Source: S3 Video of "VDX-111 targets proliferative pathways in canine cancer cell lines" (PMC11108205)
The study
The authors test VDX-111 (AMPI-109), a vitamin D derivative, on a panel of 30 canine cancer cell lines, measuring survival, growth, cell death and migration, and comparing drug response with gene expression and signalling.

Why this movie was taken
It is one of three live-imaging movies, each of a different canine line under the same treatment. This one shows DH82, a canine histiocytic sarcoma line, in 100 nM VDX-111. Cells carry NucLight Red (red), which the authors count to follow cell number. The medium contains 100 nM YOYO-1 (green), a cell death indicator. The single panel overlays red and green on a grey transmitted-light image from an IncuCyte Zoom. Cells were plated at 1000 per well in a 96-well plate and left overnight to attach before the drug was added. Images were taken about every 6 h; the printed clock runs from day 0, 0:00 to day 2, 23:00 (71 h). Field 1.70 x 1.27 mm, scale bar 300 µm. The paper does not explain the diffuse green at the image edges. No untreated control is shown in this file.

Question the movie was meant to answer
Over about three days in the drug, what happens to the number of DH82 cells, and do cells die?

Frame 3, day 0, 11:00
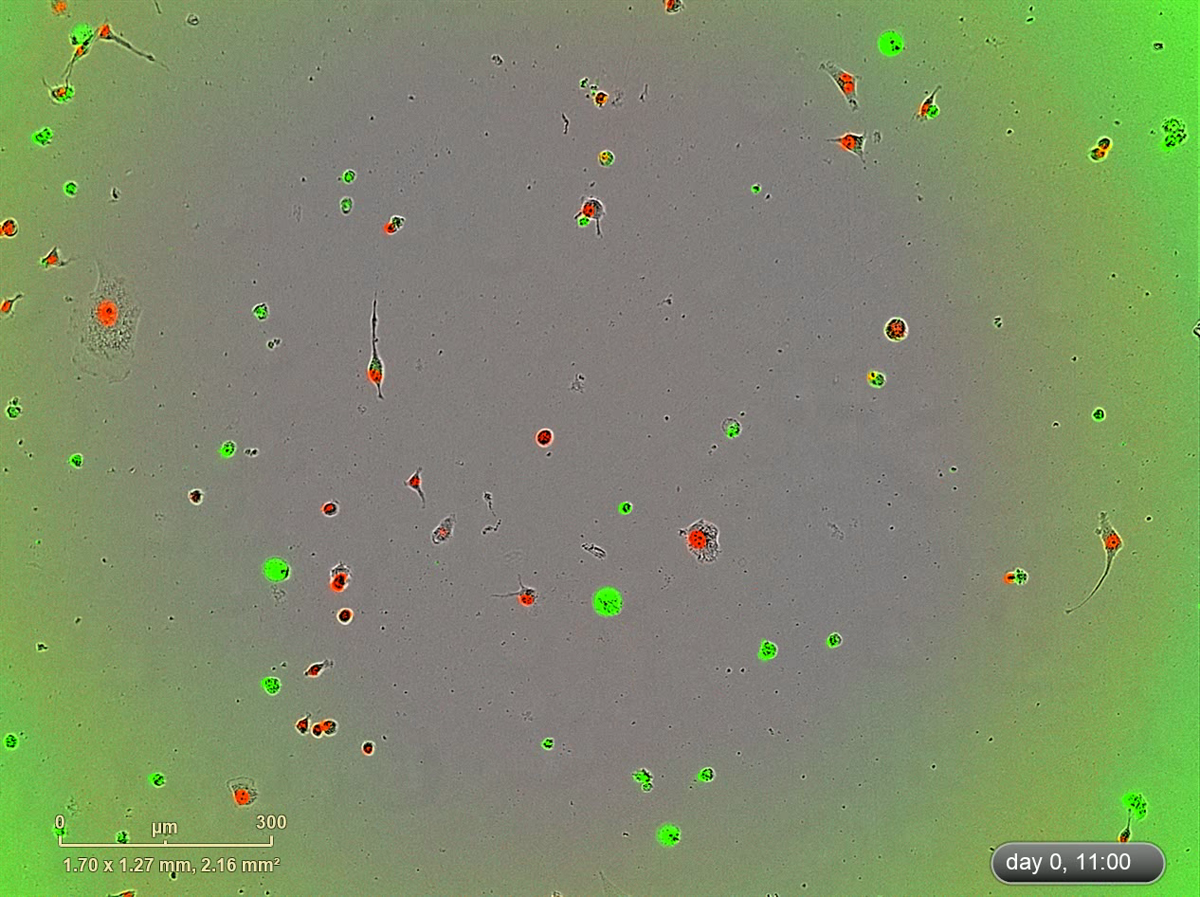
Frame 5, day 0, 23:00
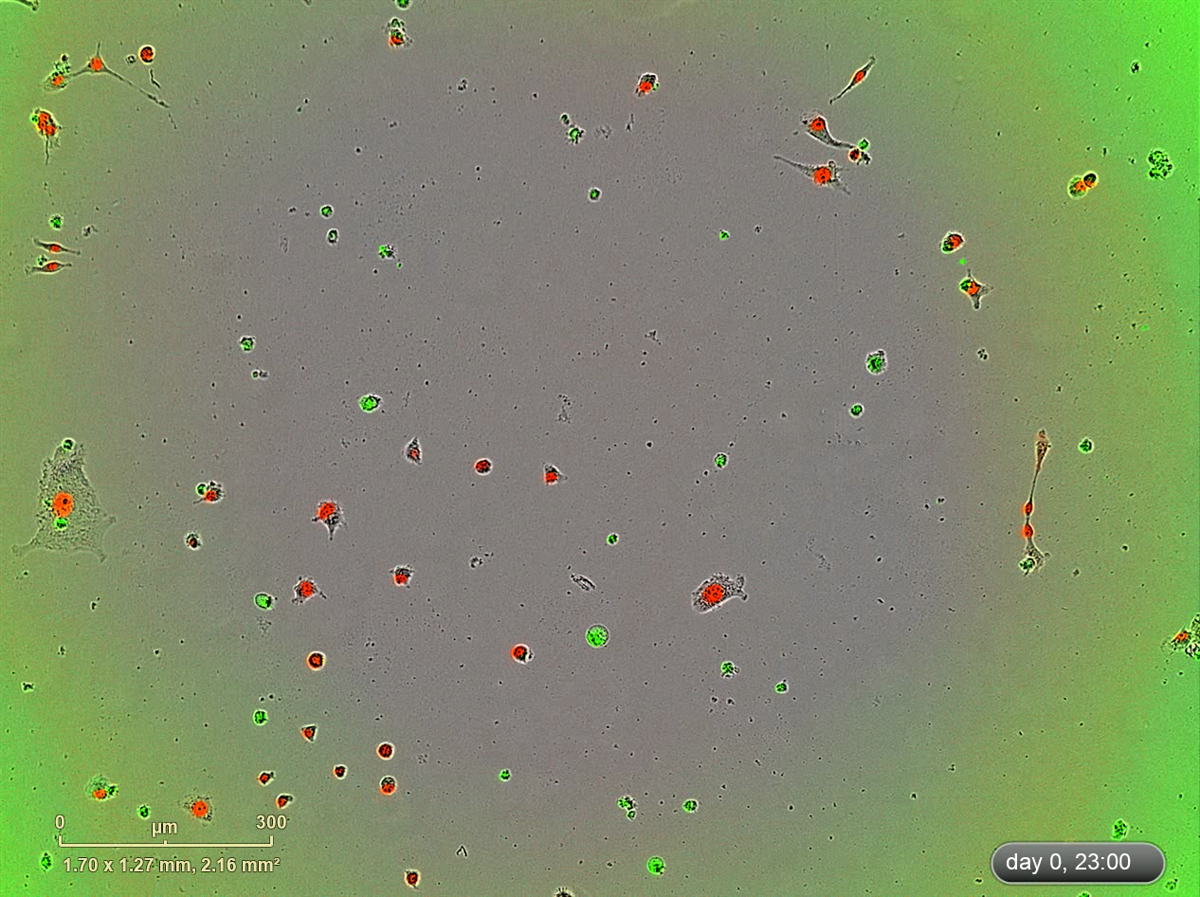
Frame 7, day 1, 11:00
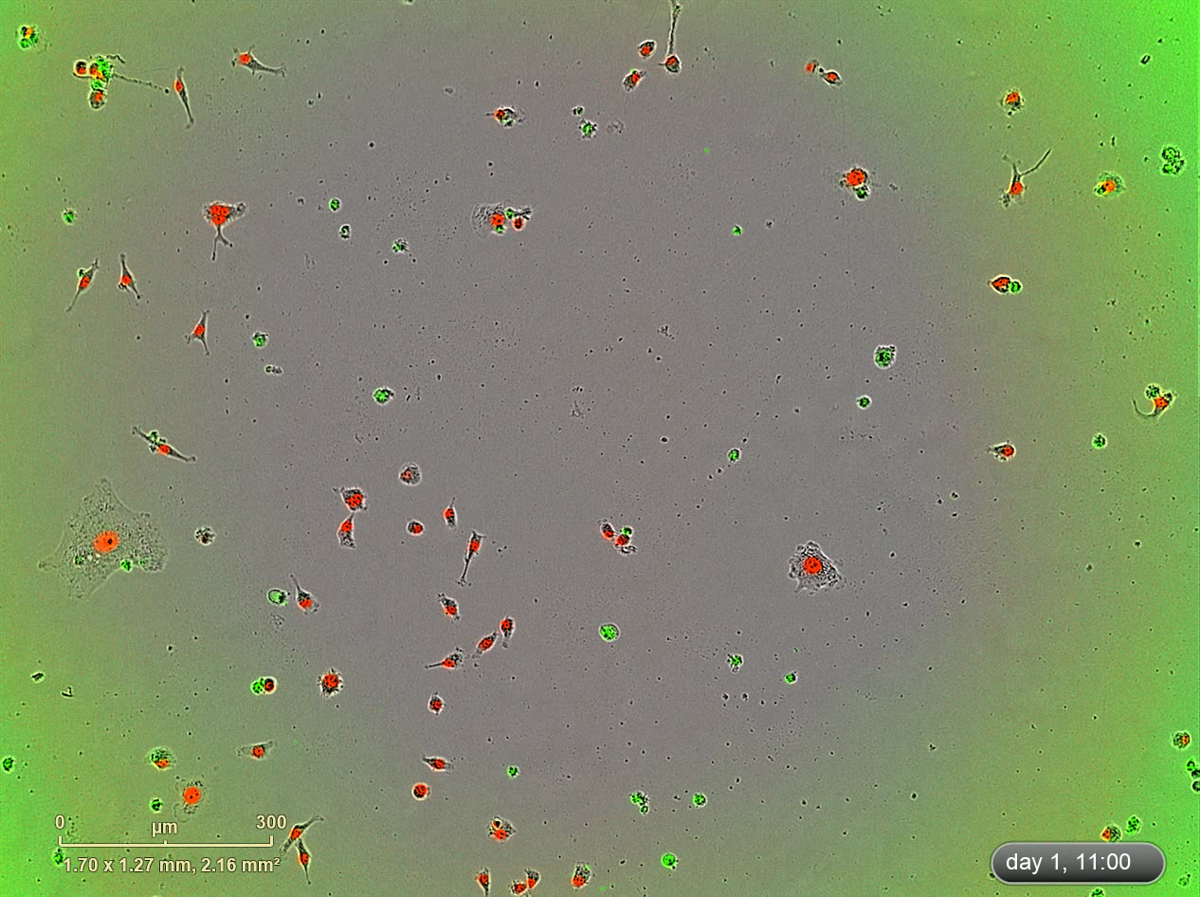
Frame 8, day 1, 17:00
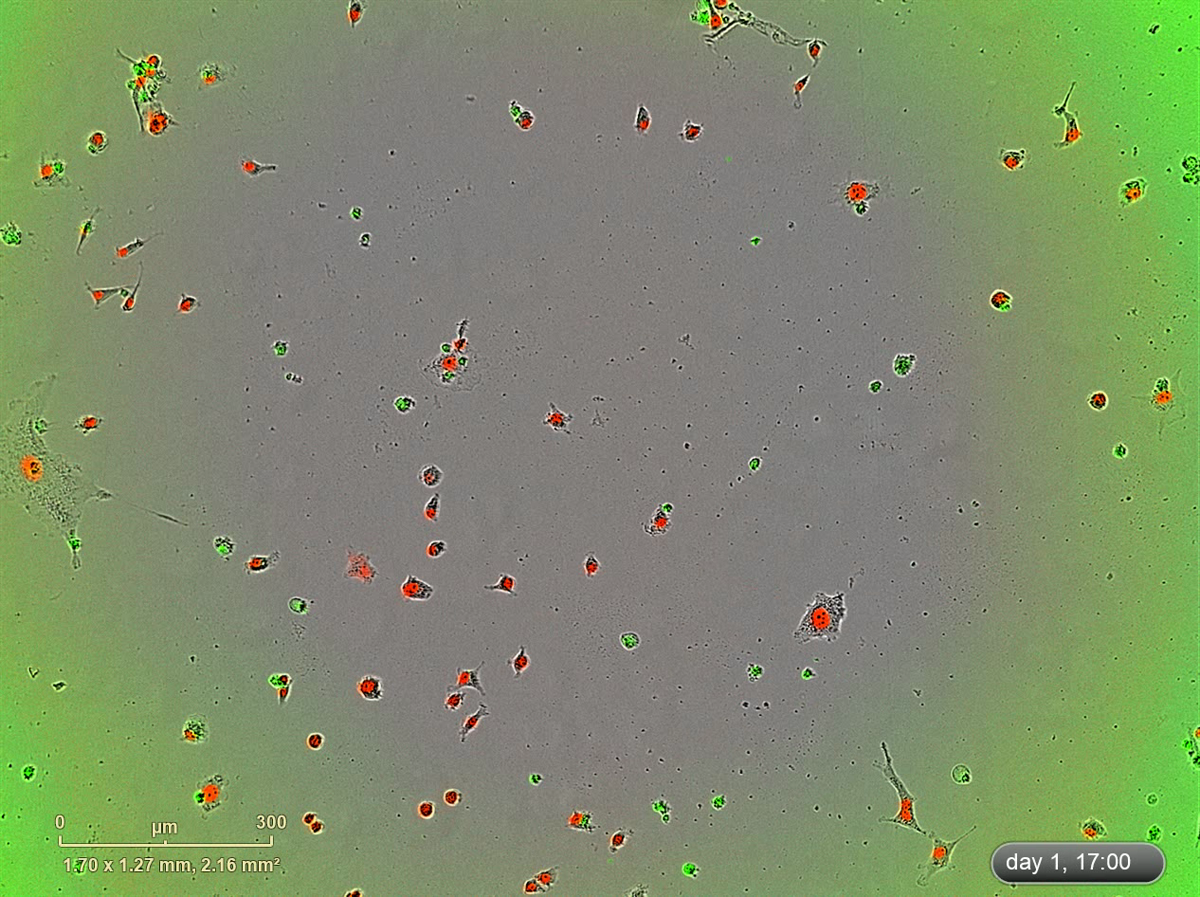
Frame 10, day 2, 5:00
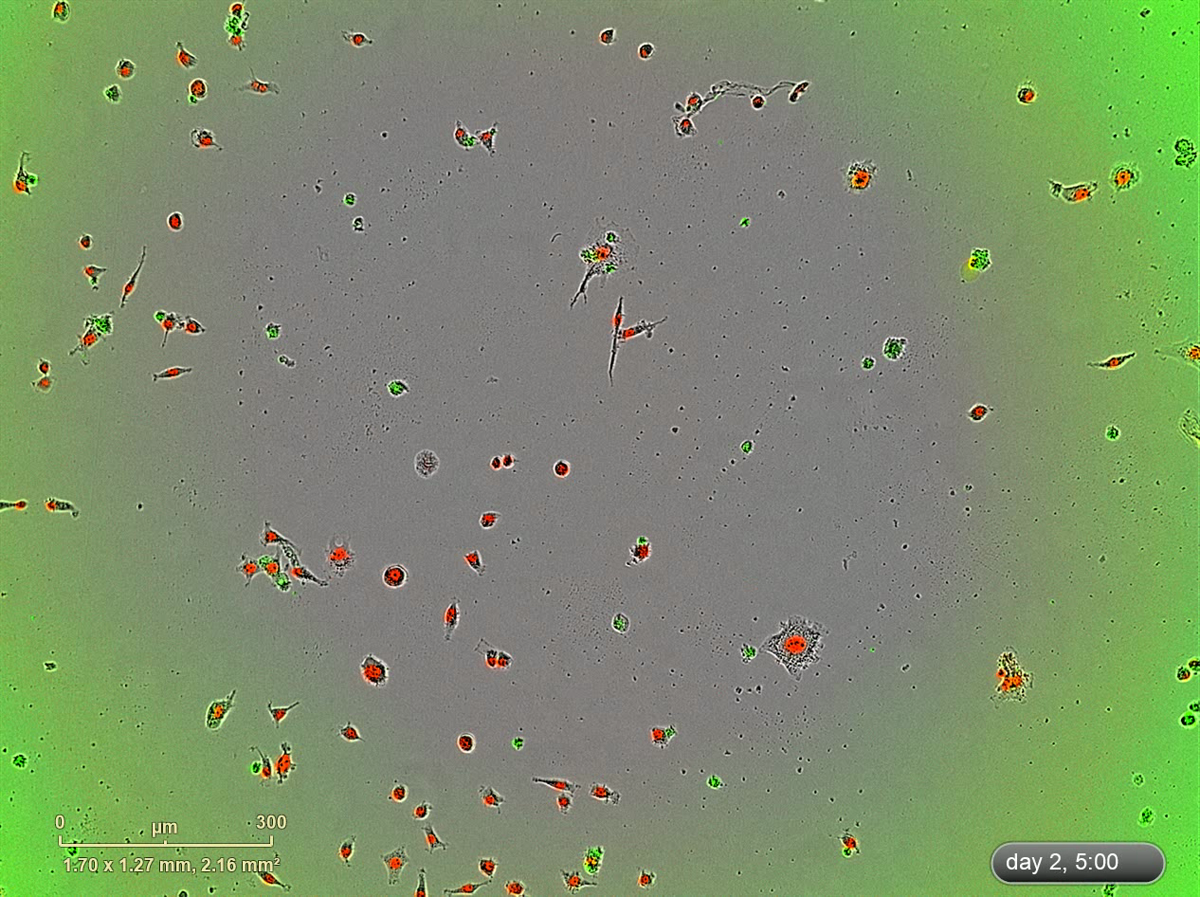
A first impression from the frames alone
Corpses shift from lying free to sitting on living cells, which hides cumulative death. Frames: corpse number stays near 30 from 11 h onward while deaths continue. The notes count about a fifth of corpses touching living cells at 11 h and nearly two thirds at 71 h. Several travel with cells, including a cluster on the broad cell. Inference: tumour cells gather their dead, so a YOYO-1 object count is a balance of death, fading and clearance. Rising cell density explains only part of the contact.

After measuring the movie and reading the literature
Dog tumour cells gather some dead neighbours
In a dish of drug-treated dog histiocytic sarcoma cells, dead cells move over three days from lying alone to sitting against living cells, partly because some survivors pick them up and partly because survivors multiply, but whether they are eaten, or lost from the death count, is not shown.

What could not be tested comes first. There is no uptake block, untreated movie, z-section or frame closer than 6 h, so ingestion, dependence on the drug and a clearance-masked death count remain open. The claim that deaths continue is not borne out among free corpses: 7 new ones after 23 h against 32 before.

The redistribution is real. Corpses away from any nucleus fall from 26 to 5 between 17 and 71 h and those beside one rise from 6 to 23, with the sum roughly steady. From 11 h contact is 2.4 to 4.5 times what locally shifted placements give. That ratio does not climb while nuclei rise from 35 to 137, so growth of the culture accounts for part of the rise.

Do cells move corpses? From 23 h I followed 131 free corpse-intervals and looked at all 19 flagged losses, unblinded. In 5 the corpse is next seen on an adjacent living cell. Six are compatible but ambiguous, one has no visible destination, three were already attached to the broad cell or its strand, and four were short shifts of corpses that stayed free. The broad cell reaches a free corpse, bears one and travels with green bodies. Losses cluster near cells: 10/29 at 25-50 px against 0/53 beyond 80 px, or 2/53 with a looser rule, one of these a real loss with no nucleus near. Some free corpses also shift passively, mainly at 17-23 h. So pick-up occurs; whether it outweighs density is only moderately likely.

The companion movies do not provide a clean absence. Bliley corpses are in contact well above chance. CTAC starts at chance and rises above it, and 4 of its 7 flagged losses end on or against a cell. A difference in timing between lines is a lead from one field each.

Nothing here shows that corpses are eaten. Dimming early on affects untouched corpses in both lines, so it is not clearance. The source paper plots its YOYO-1 ratio only at 23 h and says nothing of corpse handling.

DH82 is already known to take up bacterial particles avidly, astrocytes gather whole corpses in time-lapse, and engulfment of dead siblings by ordinary cells is widespread. What remains new is small: drug-surviving DH82 cells in this field visibly move some of their own dead.

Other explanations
1. Density: cells multiply and spread against corpses. Seen; nuclei rise about fourfold and fold enrichment is flat. Cannot alone give contact 2.4-4.5 times local chance or the 5 clear transfers. About 0.3 as the larger cause.

2. Fading of free corpses with new deaths in contact. Fading is real early, but brightness is about steady from frame 7, and emptied sites lack a phase body. New deaths in contact cannot be excluded. About 0.07 as the larger cause.

3. Passive shift or washing by stage motion or flow. Real: 4 late and most of 5 early flagged events are short shifts with no cell near. It explains short moves, not arrival on cells. About 0.03 as the larger cause.

4. Segmentation: green parts of living cells or residual red in a corpse inflate the near class, especially early. Contributor of unknown size; the 72/118 'emptied' below 15 px in a check is not relied on.

5. Attached against ingested: unresolved with one overlay plane.

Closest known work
Nearest, passages opened: PMC3312890, where time-lapse shows astrocytes collecting whole corpses towards the cell body, with ingestion shown by electron microscopy. Same gathering; here the collectors are motile tumour cells and ingestion is unproven.
PMC5831740 (passages opened): DH82 has high uptake of pHrodo E. coli particles. Same line; different target.
PMC6695441 (passages opened): 21 normal lines engulf dead siblings, and it cites the same in cancers, including bladder.
PMC9632905 (passages opened): chemotherapy-senescent breast cancer cells engulf living neighbours.
PMC3728300 (passages opened): CD14 tethers apoptotic cells on myeloid and other cells.
PMC7612538 (abstract only): separate tracking of death and clearance.
Left as new: only that DH82 survivors in this field visibly move some of their own dead; 10 searches found no such report.

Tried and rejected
Withdrawn from my first draft: (a) 'CTAC leaves its dead lying', since 4 of its 7 flagged losses end on or against cells; (b) the corpse lost at frame 12 as a decisive transfer, since a green-bearing cell was already in view at frame 11 (no. 16); (c) 'no departures far from cells', which holds only at the strict threshold.
The automated line difference (15/167 vs 2/238, p=6e-5) is not relied on: intervals repeat the same corpses, it includes short shifts, and the bare-phase rule misses CTAC pick-ups where cells cover the site. Clear transfers alone are 5/131 vs 4/205. The 23 h to 71 h comparison, 13/20 vs 12/29, is not significant (p=0.15).
Corpses already on cells cannot be tracked at 6 h: 139/148 DH82 and 72/78 CTAC are 'not at site'. Brightness as digestion: rejected. Bliley fate not run: few free corpses.

